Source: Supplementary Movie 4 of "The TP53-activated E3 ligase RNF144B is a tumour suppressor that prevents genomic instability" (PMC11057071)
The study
The authors reduce or remove RNF144B, whose gene can be switched on by the transcription factor TP53, in mouse and human cells carrying oncogenes. They compare these cells with control cells and with cells lacking TP53 (TRP53 in mouse), looking at growth, DNA repair and cell division.

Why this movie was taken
It belongs to a live-imaging set on mitosis. The cells are mouse embryonic fibroblasts expressing E1A and HRas G12V, with an shRNA against Trp53 (shTRP53), the comparison genotype to RNF144B knockdown. They were held in G2 for 18 h with 15 µM RO-3306, a CDK1 inhibitor, and imaged after its removal. DNA is stained with siR-Hoechst and shown in grey; this is the only signal displayed. It is a single panel from a confocal microscope. The methods give one image every 4 min; no clock or scale bar is visible in the frames seen, and it is not stated whether every time point is kept.

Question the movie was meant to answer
How do these cells go through mitosis after release from the G2 arrest, and how is their DNA shared between daughter cells?

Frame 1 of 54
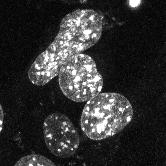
These mouse fibroblasts are still in interphase, with chromatin decondensed inside smooth-edged nuclei and no individual chromosomes or metaphase plate visible in the central group. siR-Hoechst favours AT-rich DNA, so the bright spots are mostly chromocenters, where the satellite repeats around mouse centromeres cluster; the dimmer material between them is the rest of the genome. Spindle, membrane and envelope are unlabelled and must be inferred.

RO-3306 blocks CDK1, the kinase that with cyclin B drives chromosome condensation, envelope breakdown and spindle assembly. Because the inhibition is reversible, washout should let G2 cells enter mitosis fairly synchronously. The movie then tests whether sister chromatids align and separate evenly. E1A and HRas G12V push proliferation, while Trp53 knockdown weakens the arrest or death that normally follows DNA damage or faulty division, so abnormal cells can keep cycling.

The nuclei already differ. Several are large and dense, as expected of replicated or possibly polyploid genomes, whereas a smaller, fainter oval one probably holds less DNA and may not be in G2. The long, waisted nucleus could be one misshapen nucleus, perhaps from an earlier failed division, or two overlapping ones. A compact, intensely stained body nearby may be a dying or mitotic cell.

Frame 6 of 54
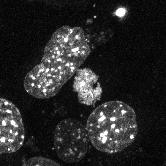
The central cell has entered mitosis, as expected once CDK1 is free of RO-3306. Its chromatin first condensed into coarse clumps and threads within a still nucleus-shaped territory, then lost its smooth outline and drew together into a dense, ragged mass. That abrupt step, about 4 to 8 min if every time point is kept, fits envelope breakdown: CDK1-cyclin B is known to drive lamin disassembly and activate condensin. Chromocenters stand out less because the chromosome arms are now compact too. The notch in the mass may be where the forming spindle displaces chromosomes; with no plate yet, this is prometaphase.

The neighbours keep smooth outlines and distinct chromocenters, so release is not synchronous here; they may differ in cell-cycle stage or in checkpoint signalling. The long nucleus has become broader and less waisted but remains in interphase, and whether it is one nucleus or two is unresolved. The compact bright body has not changed form, which favours a dying cell over a mitotic one.

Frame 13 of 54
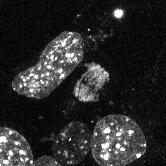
The central cell has aligned its chromosomes and then abruptly entered anaphase. Its scattered prometaphase mass first narrowed into a ragged bar with arms projecting from it, a metaphase plate seen edge-on, so a working spindle must have gathered the chromosomes. Between the last two frames, chromatin parted across the plate's short axis. Known from other work, once the spindle checkpoint is satisfied, APC/C-CDC20 triggers destruction of securin and cyclin B, and separase cuts cohesin; that switch explains slow alignment followed by sudden separation. At 4 min per frame, the cell took roughly 30 min from envelope breakdown, so there is no sign of a prolonged checkpoint arrest.

The two sister masses are still joined by many strands running along the separation axis. These could be long arms trailing normally in early anaphase, or sisters still entangled or fused; strands that persist would favour true bridges.

The neighbours remain in interphase. The long nucleus has moved and bent as one continuous body, favouring a single lobed nucleus.

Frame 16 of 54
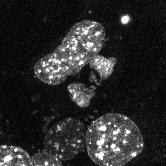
The dividing cell has passed through anaphase into what looks like early telophase, but segregation is incomplete. The sister masses roughly doubled their separation in the first frame step (about 4 min if every time point is kept), then gained none, so something may be restraining them. Most joining strands cleared in that step, so they were probably trailing arms. One bundle along one side of the former plate persisted, first as a thin link between the sisters and now as a looped clump with fine threads in the midzone. This supports a chromatin bridge, a lagging chromosome, or both. Fused chromosomes, incompletely replicated or decatenated sisters, or a kinetochore pulled toward both poles could each cause it. So could the stain: in human cells, SiR-Hoechst under imaging light entangles chromosomes, causing bridges and limiting anaphase elongation [PMC10509460]. DNA stain alone cannot tell.

The daughter masses are now broader and more textured, and one is clearly less intense, as expected when falling CDK1 activity lets chromatin decondense. If the stranded DNA acquires its own envelope, it could become a micronucleus, though none is visible yet.

The neighbours remain in interphase. The long nucleus now shows deeper indentations on both sides, leaving overlapping nuclei possible again.

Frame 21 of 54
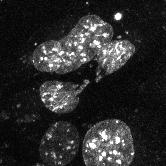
The daughters are leaving mitosis and rebuilding interphase nuclei, each still carrying part of the unresolved DNA. Over about 20 min, if every time point is kept, both chromatin masses have enlarged, rounded and become coarsely streaked, with a few bright foci returning. This fits chromosomes decondensing inside re-forming envelopes that swell as nuclear import resumes, though the envelope itself is unseen.

The midzone clump has resolved into two tapered tails, one per daughter, pointing at each other. A single lagging chromosome would not readily give matching tails, so a bridge, or long arms separated late, is now more likely. The gap between the tips widened as the daughters moved apart, probably pulled by the cells respreading. The bridge may have broken or been untangled, or a DNA thread too thin or out of focus to detect may still join them. The faint blob between the daughters is no longer visible, and no distinct micronucleus has replaced it.

The neighbours remain in interphase; the long nucleus bends further without dividing.

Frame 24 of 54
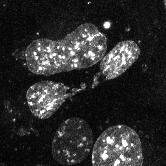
The daughters are moving apart as early G1 cells, but the leftover chromatin between them now looks tethered rather than freed. The distance between the two nuclei grows by roughly a fifth, yet the gap between the facing tail tips stays about the same. One daughter's nucleus is drawn into a teardrop tapering into its tail, which has lengthened and thinned into a beaded strand. If the DNA had simply snapped, the tails should recoil, so this weakens my earlier suggestion that the bridge may have broken. Probably a thin thread still crosses the gap, or both tips are held at the unseen midbody. In other cells, bridges often outlast mitosis and can delay abscission through Aurora B, while actomyosin pulling later breaks them.

The other daughter has become a smoother oval, now clear of the long nucleus, but keeps its tail. Both daughters remain streaked, with chromocenters not fully regrouped.

The neighbours stay in interphase.

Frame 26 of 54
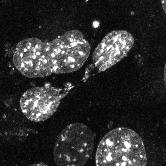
The daughters still seem to be joined by DNA. As their nuclei draw slightly further apart, a very faint filament can now be made out crossing much of the gap between the facing tail tips. Near the detection limit and clear only in the latest frame, it favours a stretched chromatin bridge over two freed ends, though siR-Hoechst cannot show whether both tips also meet a midbody.

The daughter with the teardrop nucleus keeps a mildly elongated body, while its beaded tail has shortened and gathered into a knot. The gap between tips has widened by about half, more than the nuclei themselves have separated. Probably part of this strand is relaxing toward its nucleus while its thinnest stretch still bears tension. In the other daughter, a bright chromatin streak runs toward the tail root, consistent with a pull reaching inside the nucleus.

A small DNA body has also appeared beside the shoulder of the teardrop nucleus and persists for two frames. It may be a nuclear bud or micronucleus, or a fragment drifting into focus.

The neighbours remain in interphase; the long nucleus is again more sharply waisted.

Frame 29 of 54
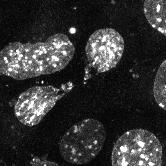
The daughters have stopped separating, and tension along the leftover chromatin now looks uneven. The distance between their nuclei and the gap between the tail tips are both about unchanged. The daughter near the long nucleus rounds from an oval aimed at its tail. Its streak toward the tail root breaks into shorter patches, and its interior streaks give way to rounder foci, probably chromocenters regrouping as G1 proceeds. Its sister does the opposite, stretching back into a teardrop toward its knotted tail, so pull there, or cell shape change, persists.

The faint filament flickers at the detection limit: it drops out, is just discernible in the middle frame, and is no longer clear in the latest. Thinning or a shift in focus explains this at least as well as breakage. Neither tail shows clear recoil, and both tips may be anchored at an unseen midbody.

The small DNA body now lies against the tail knot rather than the nuclear shoulder. If it is the same body, it is mobile, which argues against a fixed nuclear bud and leaves a micronucleus or tail fragment possible.

The neighbours remain in interphase.

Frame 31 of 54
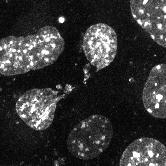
The daughters still seem to be tethered by leftover DNA, and the pull is reshaping both nuclei. The distance between them barely changes, but a fine point now extends from the tail knot toward the sister's tail, and in the middle frame a faint thread nearly spans the gap. This supports a persistent thread that drifts in and out of detection, rather than a broken bridge. A shared midbody attachment remains possible.

The teardrop nucleus has broadened at its base, while its stalk stays narrow and lines up with a long chromatin streak inside. Probably local tension is holding that chromatin stretched while the rest of the nucleus rounds. Its sister has become oval again, with a blunt point beside the tail root.

The small DNA body has separated from the knot and sits between it and the nuclear shoulder, rounded and present in both new frames. That favours a forming micronucleus, though an out-of-plane link is possible.

The neighbours stay in interphase. The compact bright body moves along with the long nucleus, so it may be carried in or on that cell.

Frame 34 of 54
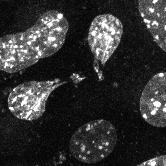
The daughters are pulling apart again, and both nuclei now give way toward the leftover chromatin, which suggests they are still mechanically linked. The distance between them grows by roughly a tenth. In the middle frame a thin thread runs from the knot to the tip of the opposite tail, the clearest link so far. The daughter that had been oval draws out into a teardrop with streaks running toward its tail, and its sister's stalk becomes longer and curved. The knot lags behind its own nucleus as that cell retreats, staying near the opposite tail and leaving only a very thin connection to the stalk. Probably the knot is held by a bridge thread or midbody while each respreading cell pulls on its nucleus. In the latest frame the opposite tail has swung and blunted and the thread is no longer detectable, so loss of that connection cannot be excluded.

The small DNA body, if the same one, now touches a second prong from the nuclear shoulder, weakening my case for a free micronucleus.

The neighbours remain in interphase. The long nucleus has slid beneath the nearly stationary compact body, arguing against my suggestion that it carries it.

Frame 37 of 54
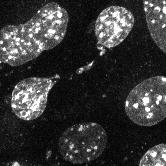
The daughters are still joined by chromatin, and a brief stretch now shows this most directly. As their nuclei separate by roughly another tenth, the swung tail, the knot and the opposite stalk pull into one straight, beaded line with only short gaps. Loose ends would not readily align like this; a bridge under tension would.

In the next frame the line opens on both sides of the knot. The tail beyond it shortens into a crumpled stub and its nucleus rounds, while the opposite stalk also shortens. Such recoil fits tension released by breakage, or chromatin slipping back as the bridge's thinnest part stretches below detection. I favour at least partial failure, but this thread has already dropped in and out of detection. In human cells visible bridges last about 10 h on average and break in a taut stretch [PMC7347108]; complete failure here would be early.

The knot lengthens and moves toward the daughter away from the long nucleus, leaving a speck of DNA behind. Its link to its presumed parent nucleus is therefore probably weakening, and my assigning it to that daughter is less secure; if both links fail, it could become a micronucleus.

The neighbours remain in interphase. The compact body, last seen over the long nucleus, is gone; it never formed chromosomes, so it was probably a dying-cell remnant, now cleared or out of focus.

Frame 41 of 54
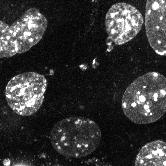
The chromatin bridge is now breaking up into separate pieces, and the pull on at least one daughter nucleus appears to be easing. The teardrop nucleus first loses its broad stalk, leaving a small DNA bead on a thin neck. The neck then thins to a faint thread, still just detectable in the latest frame, while the nucleus rounds up, even though the two nuclei end nearly a tenth farther apart. A nucleus under full tension should have stretched, so the bridge has probably weakened or failed beyond the bead, while the bead itself stays linked to this nucleus.

The midzone knot meanwhile kinks and divides into two compact bodies, still separate in the latest frame, probably as the slackened chromatin retracts and folds. The sister keeps its beaded stub, so its connection is less clearly lost. Threads below detection could still join any of these pieces.

If the stranded bodies acquire envelopes they would be micronuclei; in other cells, broken bridges yield damaged chromosomes and, after the next division, frequent micronuclei [PMC7347108], which weak Trp53 signalling would tolerate.

The neighbours remain in interphase.

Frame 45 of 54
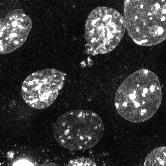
The daughters have stopped pulling apart and are moving back together, so any remaining bridge should be going slack. The distance between their nuclei falls by about 30%, mostly in the last two frame steps, while the midzone bodies move much less. Cell migration or crowding is likelier than DNA drawing them in, since a large neighbouring nucleus advances against the stub-bearing daughter.

The other nucleus now parts visibly from its bead. Their fine neck is clear at first, then a dark gap opens between the bead and a short spike left on the nucleus, and a sharp tip remains. The neck has broken or thinned below detection. The bead is no longer distinct in the latest frame; it may have merged with this tip or left focus.

The two midzone bodies briefly line up, with a point and a faint thread toward the stub, then round into separate bodies beside it. That fits relaxing chromatin or developing micronuclei, but no envelope is visible. The stub meanwhile folds against its nucleus, as a bud-like bulge, so it may be reabsorbed or only overlapping.

A large, intensely stained round body with scattered fragments enters the edge of the field, probably a dying cell. The neighbouring nuclei remain in interphase.

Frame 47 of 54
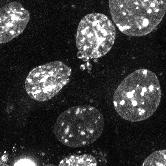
The daughters keep moving back together, and the stranded DNA now appears attached to the stub-bearing daughter. The distance between the two nuclei falls by roughly another quarter, so a bridge, if one remains, is probably slack. The other daughter's fine spike gives way to a broad, blunt end and then a nearly smooth oval, as expected if pull on that nucleus has eased; approach alone could ease it, so breakage is still unproven.

In the middle frame one midzone body joins the stub-bearing nucleus by a short bright neck, in line with a chromatin streak inside. The neck is less distinct in the latest frame, but my description of two separate bodies was too firm: at least one may be a tethered bud. Both now have darker centres, suggesting chromatin lining small envelopes, though none is labelled. The corner bulge persists, favouring a real nuclear bud over passing overlap.

The large neighbour advances alongside this daughter, so crowding may push it, while its sister probably migrates actively. The neighbours remain in interphase.

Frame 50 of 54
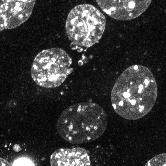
The daughter nuclei keep closing in, by roughly a sixth, but the stranded DNA is coming away from the stub-bearing daughter. As that nucleus retreats, a dark gap opens where the neck had joined it and widens over the last two frames, leaving a fine spike at the nuclear edge facing the midzone bodies. The neck has therefore broken or thinned below detection, so attachment to this daughter, which I favoured last time, is now less secure. The chromatin streak inside still runs toward the spike, so some tether may remain.

One midzone body keeps a bright rim and darker centre throughout, strengthening the case for a micronucleus, though its envelope is unlabelled. A fainter speck also moves clear of the nucleus. The corner bulge resolves into a row of small bodies along the nuclear margin, probably buds or micronuclei formed from the folded stub.

The other daughter does not stay smooth: a notch and then a short bud appear on its facing side, perhaps bridge remnant rotating into view or renewed local pull. The neighbours remain in interphase.

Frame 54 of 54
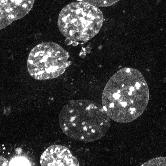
The daughters end the movie with two well-formed G1 nuclei but with DNA still stranded between them, about 2 h 45 min after anaphase if every time point is kept. Their approach has nearly stopped, with the distance falling by only about 5%. Beads briefly almost span the gap from the midzone cluster to the stub-bearing nucleus, then the gap is dark again, so a thin tether remains possible. The rimmed body blurs into a clump in the last frame, perhaps by rotating, which leaves its identity as a micronucleus probable but unproven. A faint speck drifts farther from the cluster.

The row of small bodies stays with its nucleus, whose central streak now gives way to rounder foci. The sister's bud persists, sharpening to a point in line with a bright internal streak, as a bridge remnant would.

No neighbour visibly divides; the large nucleus only slides against the faint one. A nucleus entering beside the intensely stained body, probably a dying cell, has bright, finely clumped chromatin like the daughters', so it may also be a young G1 nucleus, or one starting to condense. Bulk DNA was thus shared between two daughters but incompletely separated; one division cannot assign that to Trp53 loss, nor exclude an effect of the stain.

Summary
Removing RO-3306 frees CDK1 to drive condensation, envelope breakdown and spindle assembly; APC/C and separase are then known to trigger sister separation. One fibroblast followed this course. Assuming 4 min per frame, it was in prometaphase by about 20 min (frame 6) and entered anaphase at about 48 min (frame 13). Most chromatin separated within one frame step, but a bundle remained between the sisters (frame 16). By about 80 min, decondensing daughter nuclei carried facing tails (frame 21).

As the daughters moved apart, their nuclei were drawn into teardrops and the stranded DNA formed beaded threads, as expected of a chromatin bridge under tension (frames 24–37). It then came visibly apart: the midzone knot divided (frames 37–41) and one nucleus rounded, then lost its visible link to a DNA bead (frames 42–44). From about frame 43 the daughters came back together. At about 3.5 h, two G1-like nuclei remained with buds and probable micronuclear DNA between them. The visible neighbours stayed undivided, and a probable dying cell entered the field.

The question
This movie answers the question partly. The one cell seen dividing formed a metaphase plate and reached anaphase about 30 min after envelope breakdown, without obvious prolonged arrest (frames 6–13). It gave most of its DNA to two daughters with nuclei of roughly similar size, but segregation was faulty: chromatin stayed stranded from frame 16 to the end, best explained by a bridge (frames 33 and 36), which left fragments and buds (frames 41 and 54). The bridge's cause, its complete breakage, true micronuclei and exact DNA shares remain unresolved. The stain itself is a candidate cause: in human cells, SiR-Hoechst under imaging light entangles chromosomes and produces anaphase bridges [PMC10509460]. Another film of this genotype also shows a thin bridge, but with the same stain. With one division here, the defect's frequency and its dependence on Trp53 loss cannot be judged.

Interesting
First, bright chromatin streaks inside the daughter nuclei align with the tails or buds, in one daughter until the end (frames 31 and 54). Bridge chromosomes may stay stretched inside G1 nuclei and delay chromocenter regrouping. Moderately sure; laser-cut the bridge and test for relaxation, with labelled centromeres and telomeres. In the other film of this genotype a nucleus keeps a spike long after its visible bridge is lost, so a spike alone does not prove tension.

Second, the distance between daughter nuclei falls by more than half between frames 41 and 54. Migration or crowding could explain this, but so could a cleavage furrow regressing around trapped DNA, a known outcome of bridges [PMC8699595], giving a binucleate cell that weak Trp53 signalling may tolerate. Low confidence for regression; image membrane and midbody markers for longer.

Third, no neighbour visibly divides after release. They may be outside G2, polyploid, or held by DNA damage; SiR-Hoechst can itself cause DNA damage and G2 arrest [PMC5962532]. The lack of division is clear here, the cause uncertain. Combine a FUCCI reporter with DNA content and γH2AX, and compare bridges and mitotic entry with fluorescent H2B.

